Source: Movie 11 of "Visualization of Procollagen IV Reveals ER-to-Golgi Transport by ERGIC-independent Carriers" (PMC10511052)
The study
The authors tag the α1 chain of procollagen IV with a cysteine-free green fluorescent protein (cfSGFP2-col4a1), express it in human HT-1080 sarcoma cells, which also make their own collagen IV, and film how it travels from the endoplasmic reticulum (ER) to the Golgi complex. Ascorbic acid is added to the medium to start this transport.

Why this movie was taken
It is part of the comparison of procollagen IV with RAB1, a small GTPase that regulates ER-to-Golgi transport and marks the ER-Golgi intermediate compartment. Green is cfSGFP2-col4a1; red is taken to be mScarlet-RAB1B. Single panel, live imaging. The printed clock runs from 02:29:45 to 02:37:21 (h:min:s), probably counted from ascorbic acid addition; about 58 distinct frames suggest roughly 8 s between frames. Scale bar 10 µm. The movie has no detailed caption, so the colours are inferred from the text, and whether any area was photo-bleached beforehand is not stated.

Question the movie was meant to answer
How do the positions of procollagen IV and RAB1B relate to each other over time within one cell?

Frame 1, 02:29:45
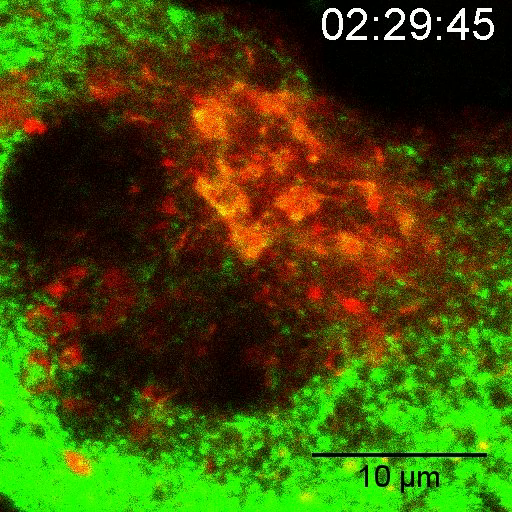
This HT-1080 cell makes procollagen IV in the ER, where three α chains join and fold into a long triple helix. Ascorbic acid keeps the prolyl hydroxylases active, and their hydroxylation stabilises that helix; without it, procollagen is known to stay largely in the ER. Many secretory cargoes leave at ER exit sites and reach the Golgi in carriers that bear RAB1, which recruits tethers that help membranes dock and fuse (PMC7390636). Procollagen IV need not do the same: a later study from the same group describes its carriers as lacking intermediate-compartment membranes (PMC11930776). The movie asks whether cargo and RAB1 travel together or meet only at certain stages.

About two and a half hours in, probably counted from ascorbate addition, the cell holds procollagen at both ends of this route. The peripheral ER is packed with cfSGFP2-col4a1, bright enough to come close to saturation and hide weak RAB1 there. Beside the dark nuclear area, RAB1B and procollagen share a cluster of patches, probably Golgi with some intermediate-compartment membrane, that cargo has already reached. Between the two, procollagen is sparse: small procollagen spots lack obvious RAB1B, and some RAB1B-rich bodies carry little procollagen. RAB1B also outlines several ring-like structures near the nucleus and one at the ER's inner border, of uncertain identity. The low ER signal centrally could be natural or the result of earlier bleaching, and one frame cannot show which spots are moving cargo.

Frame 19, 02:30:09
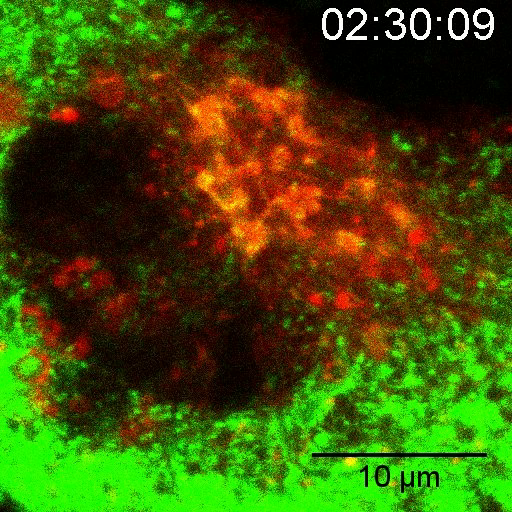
RAB1B membranes travel in short runs and pauses while the shared cluster beside the nucleus stays in place. In the peripheral ER, one RAB1B-rich body moves about 5 µm in the first 12 seconds, then slows as it reaches the ring-like structures near the nucleus. That is about 0.4 µm per second with a steady direction, which suggests motor transport along a microtubule rather than diffusion. It is heading for the rings, not the main cluster. Its apparent procollagen may come from the bright ER around it, so it is not proven cargo. A second body, with little visible procollagen, moves nearly 2 µm along the nuclear edge and pauses.

Two RAB1B bodies below the cluster draw together, almost touch, and remain separate, so fusion is not shown. The cluster keeps its overlap of both markers without an obvious gain in procollagen. So far, RAB1B can move without clear procollagen, while the two share stable membranes; a cargo delivery has not yet been seen.

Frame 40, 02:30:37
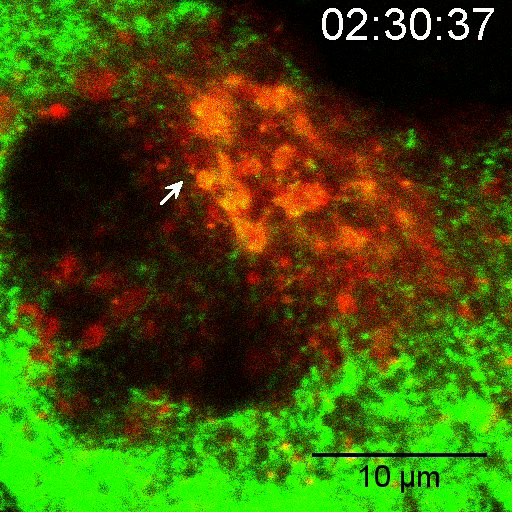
A small carrier loaded with procollagen but without detectable RAB1B is running toward the shared cluster. The authors' arrow follows a procollagen spot at the nuclear edge, which stays put from 02:30:21 to 02:30:25, then covers about 1.7 µm in 4 seconds, 1 µm in the next 4, and about 1 µm more to the cluster's margin by 02:30:37. A pause followed by roughly 0.3-0.4 µm per second suits transport along a microtubule. While the spot is clear of the cluster it stands out in procollagen, most strongly at 02:30:29, with no matching RAB1B peak; small RAB1B spots nearby move separately. At the margin the cluster's own RAB1B hides its status. This points to a cargo carrier with little or no RAB1B on it, as a later study from the same group describes for procollagen IV (PMC11930776), although RAB1B below detection, or unlabelled RAB1 made by the cell, cannot be excluded. Linking the spot between frames relies partly on the arrow.

Of the two RAB1B bodies below the cluster, one fades by 02:30:21 and a single body remains. They may have fused, or one may have left the focal plane. Near the nucleus, some RAB1B membranes briefly stretch to 2-3 µm and the rings change shape, so these are pliable, remodelling compartments. The cluster itself stays put without a clear gain in procollagen, so delivery remains unproven.

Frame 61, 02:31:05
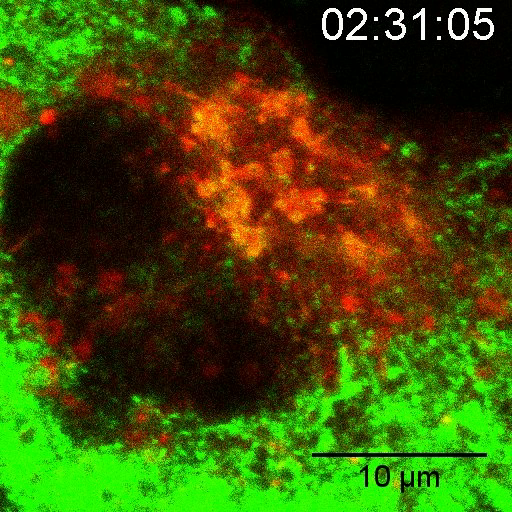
The procollagen carrier without detectable RAB1B has probably reached the shared cluster. The arrow shifts a further 0.7 µm or so along the cluster's nuclear-facing margin by 02:30:41, then is withdrawn. That fits docking or fusion with Golgi membrane, but the carrier is lost against the cluster, which shows no clear rise in procollagen. Delivery remains an inference.

A second kind of carrier follows. From 02:30:49 to 02:31:01 an unmarked spot holding both procollagen and RAB1B waits at the nuclear edge, a little over 1 µm from the cluster. At 02:31:05 it is gone, and a RAB1B spot without clear procollagen lies about 1.2 µm on, at the cluster margin. If they are one structure, it paused and then moved in. Procollagen therefore appears in small structures both with and without RAB1B.

RAB1B membranes also travel outward. At 02:30:49 an elongated RAB1B body lies between the cluster and the ER, then advances about 1.6 µm toward the ER in 4 seconds and slows at the ER edge. This could be membrane recycling after cargo delivery, or an intermediate compartment repositioning.

Beside another RAB1B body, a procollagen-filled ER strand becomes continuous over about 3 µm at 02:30:49, then breaks up near its tip, leaving small spots. Carrier budding is possible, but an ER tubule bending out of focus would look the same.

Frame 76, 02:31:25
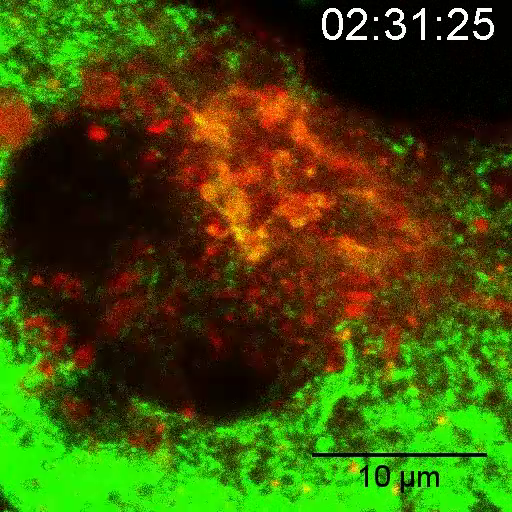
RAB1B membranes now meet the procollagen-loaded ER at its inner border, where cargo would be handed over. At the tip of the ER strand noted earlier, a RAB1B spot overlapping procollagen appears at 02:31:09 and stays about 16 seconds while the strand persists. A RAB1B body just beside it also reaches down to the ER and shows some overlap at its end by 02:31:21. Both could be intermediate-compartment membranes seated at ER exit sites, where RAB1 recruits tethers. Neither spot visibly leaves, so stable contact now fits better than the budding suggested earlier, and close apposition without transfer would look the same.

Elsewhere, a RAB1B body at the nuclear edge pauses for 12 seconds, then moves about 2 µm toward the cluster in 4 seconds and slows. That stop-and-go run fits a motor engaging a microtubule. It carries no obvious procollagen, so RAB1B traffic again need not be cargo delivery. The cluster stays put, with no clear gain in cargo.

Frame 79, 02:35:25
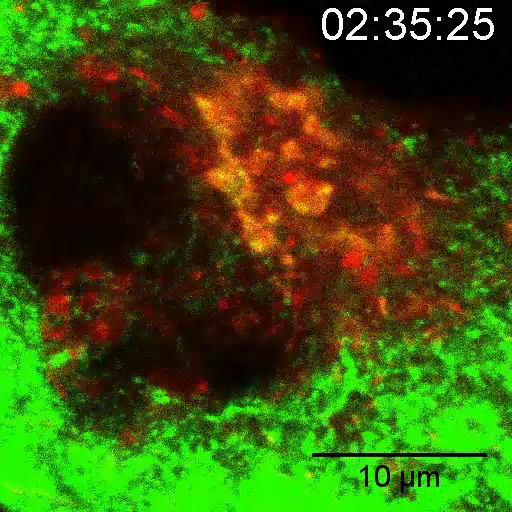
The shared RAB1B-procollagen compartment outlasts the carriers around it, and its side body now holds more procollagen. The clock jumps four minutes here, so individual carriers cannot be followed across the gap, yet the string of patches beside the nucleus and its side body keep their arrangement and both markers. That persistence suits Golgi membranes that keep their form while cargo and RAB1B pass through. In the side body, procollagen is about a quarter to a third brighter than before the gap and forms a cup-shaped rim, while RAB1B there hardly changes. RAB1B loss or bleaching therefore cannot account for it. Cargo arrival would, and so might packing of the membrane into a more compact body or a shift of focal plane. The strip facing the nucleus keeps its procollagen while its RAB1B dips slightly.

Peripheral RAB1B membranes have rearranged: the large rounded ones near the nucleus are gone or out of focus, and new RAB1B-rich bodies lie against the side body and between cluster and ER. Below the cluster's tip, a short row of small spots includes one carrying both markers, possibly a carrier, direction unknown. The double-labelled spot at the ER strand's tip is no longer distinct, so that contact may have been temporary.

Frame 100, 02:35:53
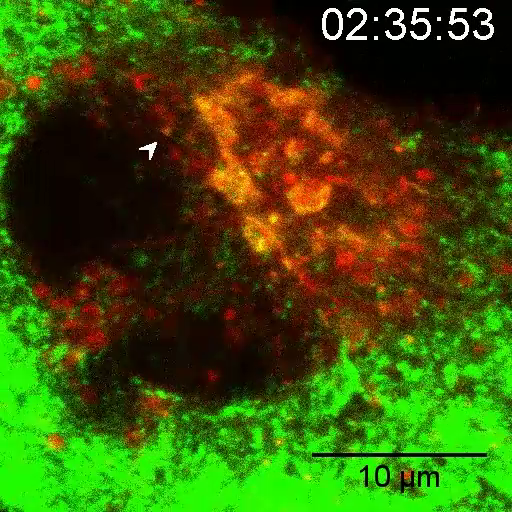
A RAB1B membrane at the border of the procollagen-loaded ER divides in two, and only the part that stays holds procollagen. At 02:35:29 to 02:35:33 a single RAB1B body sits on the ER's inner border. By 02:35:37 it is pinched in the middle, and by 02:35:41 two bodies lie a little over 1 µm apart. The inner, RAB1B-rich part moves off the ER without a procollagen peak and fades within about 8 seconds. The other remains on the border to 02:35:53, with RAB1B and some overlap with procollagen. It could be an intermediate-compartment membrane seated at an exit site that sheds a RAB1B membrane without cargo, though two bodies that overlapped and then parted, or simple contact with the bright ER, would look the same. At the ER border below the nucleus, another RAB1B body appears by 02:35:41 and stays at least 12 seconds.

By 02:35:53 the authors' mark, now an arrowhead rather than an arrow, points to a small spot at the nuclear edge about 2 µm from the cluster. Procollagen and RAB1B both peak there, unlike in the RAB1B-free carrier tracked before the gap. It is a plausible cargo carrier, but no movement has been traced yet. The cluster and its side body keep their shape and both markers, with no further procollagen gain in the side body.

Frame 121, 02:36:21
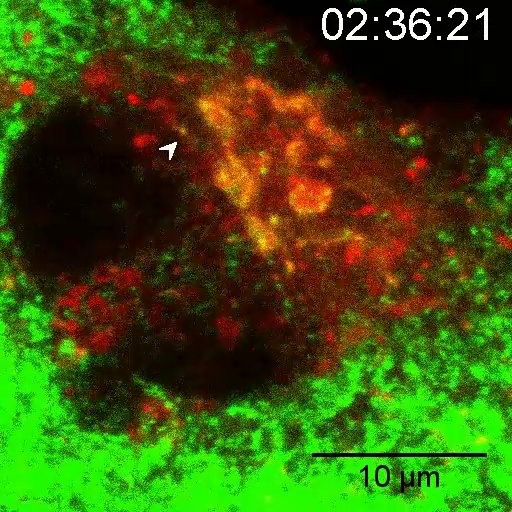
A carrier holding both procollagen and RAB1B is creeping toward the shared cluster. The marked spot at the nuclear edge stays double-labelled through 02:36:09, all but vanishes at 02:36:13, and is back at 02:36:17-02:36:21 with procollagen as strong as before and RAB1B again visible. That brief loss looks like a dip out of the focal plane rather than loss of cargo. It gains only about 1 µm in 28 seconds, around 0.04 µm per second, and still lies 1-2 µm short of the cluster. That is roughly a tenth of the speed of the RAB1B-free procollagen carrier tracked earlier, so it is probably tethered, crowded or switching between motor engagement and pauses. A second spot, richer in RAB1B, lies between it and the cluster at 02:35:57-02:36:09 and is then no longer distinct. This is a clear case of cargo and RAB1B sharing one small structure, though delivery is not seen.

Beside the cluster, a loose arch of double-labelled membrane becomes a thin strand nearly 4 µm long by 02:36:21, possibly an intermediate-compartment tubule pulled along a microtubule. The side body rounds up but keeps nearly steady amounts of both markers, with procollagen in its rim around a RAB1B-rich interior, so its higher procollagen has lasted since filming resumed.

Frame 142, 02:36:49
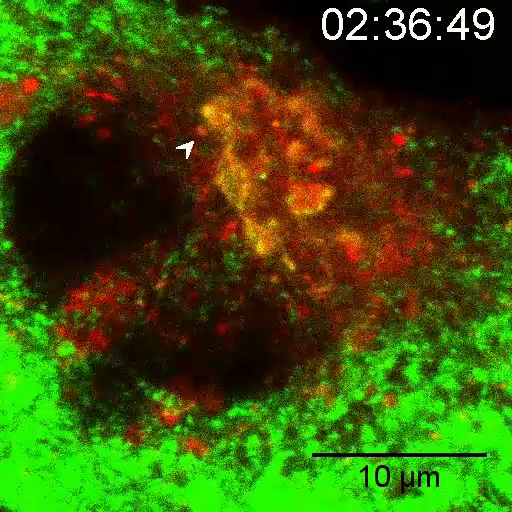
The double-labelled carrier nears the shared cluster by stopping and then advancing. The marked spot, brightest in both markers at 02:36:29-02:36:33, first stalls or slips back about half a micrometre, then gains 1.5 µm or so by 02:36:45, about 1 µm of it in one 4-second step, or 0.25 µm per second. It ends within about 1 µm of the cluster margin as a fainter, RAB1B-leaning spot, so its identity after that step rests partly on the authors' mark. Procollagen and RAB1B clearly share this carrier up to 02:36:37, and motor engagement after tethering or a stall would explain the timing. Fusion is still not seen. In the cluster's upper tip, a procollagen-rich spot begins to brighten from 02:36:29, before this carrier reaches it, so the gain cannot all come from this delivery.

The thin strand beside the cluster shortens within about 12 seconds into a compact patch against a nearly stationary RAB1B body, so it was a transient extension rather than a lasting tubular link. The patch stays procollagen-richer beside its RAB1B-rich neighbour, suggesting cargo and RAB1B occupy different zones of joined membrane, or two compartments merely touching. The side body keeps its procollagen-richer rim around a RAB1B-rich interior, probably distinct membrane domains.

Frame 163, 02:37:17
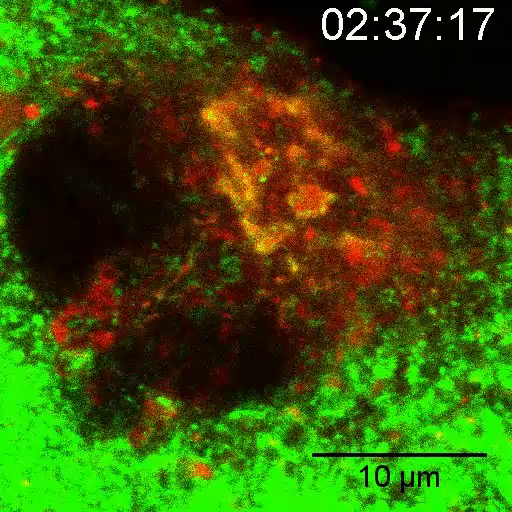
The double-labelled carrier probably reaches the shared cluster, whose upper tip now holds more procollagen. The authors' mark follows the fading spot about 0.4 µm closer to that tip by 02:36:57, then is withdrawn, and no separate spot remains. At 02:37:01-02:37:05 the tip's bright procollagen spot peaks about a third above its level before 02:36:25, with RAB1B there little changed, then partly falls back. The side body shows no such rise. The timing fits cargo arriving, but the brightening began before this carrier arrived, and condensation of cargo already present or a small focus shift could add to it. Docking fits; fusion is not resolved.

RAB1B membranes also head toward the ER. From 02:37:01 to 02:37:09 a small RAB1B spot with weak procollagen runs about 2 µm, at roughly 0.25 µm per second, toward a RAB1B body seated at the ER's inner border, and is lost by 02:37:13. Below the nucleus, a RAB1B body shifts a little over 1 µm deeper into the ER by 02:37:05, then holds. These runs could return membrane and transport machinery to exit sites, though direction alone does not prove recycling.

A strand 2-3 µm long, carrying RAB1B with some procollagen, persists beside the nucleus from 02:36:57 to 02:37:17, probably a tubule. In the side body, the procollagen rim and RAB1B core persist while carriers come and go.

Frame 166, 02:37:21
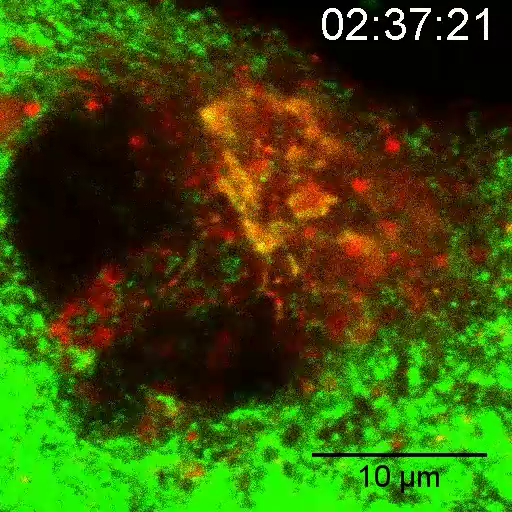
The shared RAB1B-procollagen compartment holds its form over these last 4 seconds, while the small membranes around it keep changing. The marked carrier does not reappear by the cluster's upper tip, which keeps its brighter procollagen spot. Docking stays plausible, but neither fusion nor the source of that procollagen is shown. Below the lower tip, a double-labelled body keeps the form of a thin rod about 1 µm long, and a longer strand, RAB1B-leaning, becomes clearer beside it. These could be short tubules carrying membrane and cargo, direction unknown.

In the ER below the nucleus, the RAB1B body that had moved inward dims, perhaps leaving focus. A RAB1B spot without clear procollagen appears at the nuclear edge, origin unknown.

Across the movie, procollagen and RAB1B overlap lastingly in the cluster and side body but only sometimes on small structures. In the space between ER and cluster, about 15% of procollagen spots overlap RAB1B before the gap, little more than the 13% expected by chance, and about 30% against 16% after it. One marked carrier lacks detectable RAB1B and the other carries it. That fits procollagen travelling largely without much RAB1B, with some carriers bearing both, and many RAB1B membranes move without detectable procollagen.

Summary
HT-1080 cells fold procollagen IV in the ER, and ascorbic acid supports the hydroxylation that stabilises its triple helix. Cargo then leaves at exit sites for the Golgi; many cargoes do so in RAB1-bearing carriers (PMC7390636). When filming starts (02:29:45), procollagen fills the peripheral ER and already shares a juxtanuclear cluster with RAB1B, probably Golgi with some intermediate-compartment membrane. RAB1B bodies make stop-and-go runs of about 0.3-0.4 µm per second, probably along microtubules, often without detectable procollagen. The first marked carrier (02:30:21-02:30:41) holds procollagen without detectable RAB1B, pauses, then runs about 4 µm at 0.3 µm per second to the cluster's margin. RAB1B meets the loaded ER at its border (02:31:09-02:31:25), and a RAB1B body there appears to divide (02:35:33-02:35:41), its departing part without procollagen. After a four-minute gap in the clock, the cluster is still present and its side body holds more procollagen (02:35:25). The second marked carrier holds both markers (02:35:53-02:36:37), creeps and stalls, then steps forward and is lost at the cluster's edge by about 02:37:00. Procollagen in the cluster's upper tip brightens from 02:36:29 and peaks at 02:37:01-02:37:05. Docking is likely, but fusion and cargo release are not resolved.

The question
The movie shows that procollagen and RAB1B share the destination more than the journey. They overlap lastingly in the juxtanuclear cluster and side body (02:29:45, 02:31:05, 02:35:25, 02:37:21). In transit they are mostly apart: the first marked carrier has procollagen alone, and between ER and cluster only about 15% of small procollagen spots overlap RAB1B before the gap (13% expected by chance) and 30% after it (16% by chance). Some carriers do bear both, including an unmarked spot at 02:30:49-02:31:01 and the second marked carrier, which fades and leans toward RAB1B near the cluster. Many RAB1B bodies move without clear procollagen. A later study from the same group describes procollagen IV carriers as lacking intermediate-compartment membranes (PMC11930776), which fits the first carrier and most spots but not every structure here. Near-saturated ER signal, a single focal plane, small spots that may include ER fragments, and the gap prevent following one cargo from ER to Golgi. Absence of tagged RAB1B on a carrier does not show that transport is independent of RAB1, nor does overlap show that RAB1 is required.

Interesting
1. The cluster's nuclear-facing strip becomes procollagen-richer relative to RAB1B between 02:31:05 and 02:36:49. The change comes mostly from RAB1B, which falls by about 15% where procollagen is brightest, while procollagen rises only slightly. RAB1B may be leaving as membranes mature, but RAB1B also dims by a similar amount in the neighbouring cytoplasm, so bleaching or focus could explain much of it. Confidence is low. Measure both channels in three dimensions, with bleaching controls and cis- and trans-Golgi markers.

2. The side body gains about a quarter to a third in procollagen across the gap, with RAB1B hardly changed, and from 02:35:25 to the end it has a procollagen-richer rim around a RAB1B-rich interior. This could be cargo arrival with domain sorting within one compartment, or separate membranes packed together. The pattern is convincing, its meaning uncertain. Super-resolution imaging or correlative electron microscopy could decide.

3. RAB1B-rich, procollagen-poor membranes, many of them ring-like, remain grouped beside the nucleus, away from the cluster. They could be intermediate-compartment membranes on another task or an overexpression effect. Autophagosomes are less likely, since RAB1A but not RAB1B was found on them in other human cells (PMC9939007). Their presence is clear, their identity unknown. Test with endogenously tagged RAB1B plus ERGIC-53, LC3 and LAMP1.

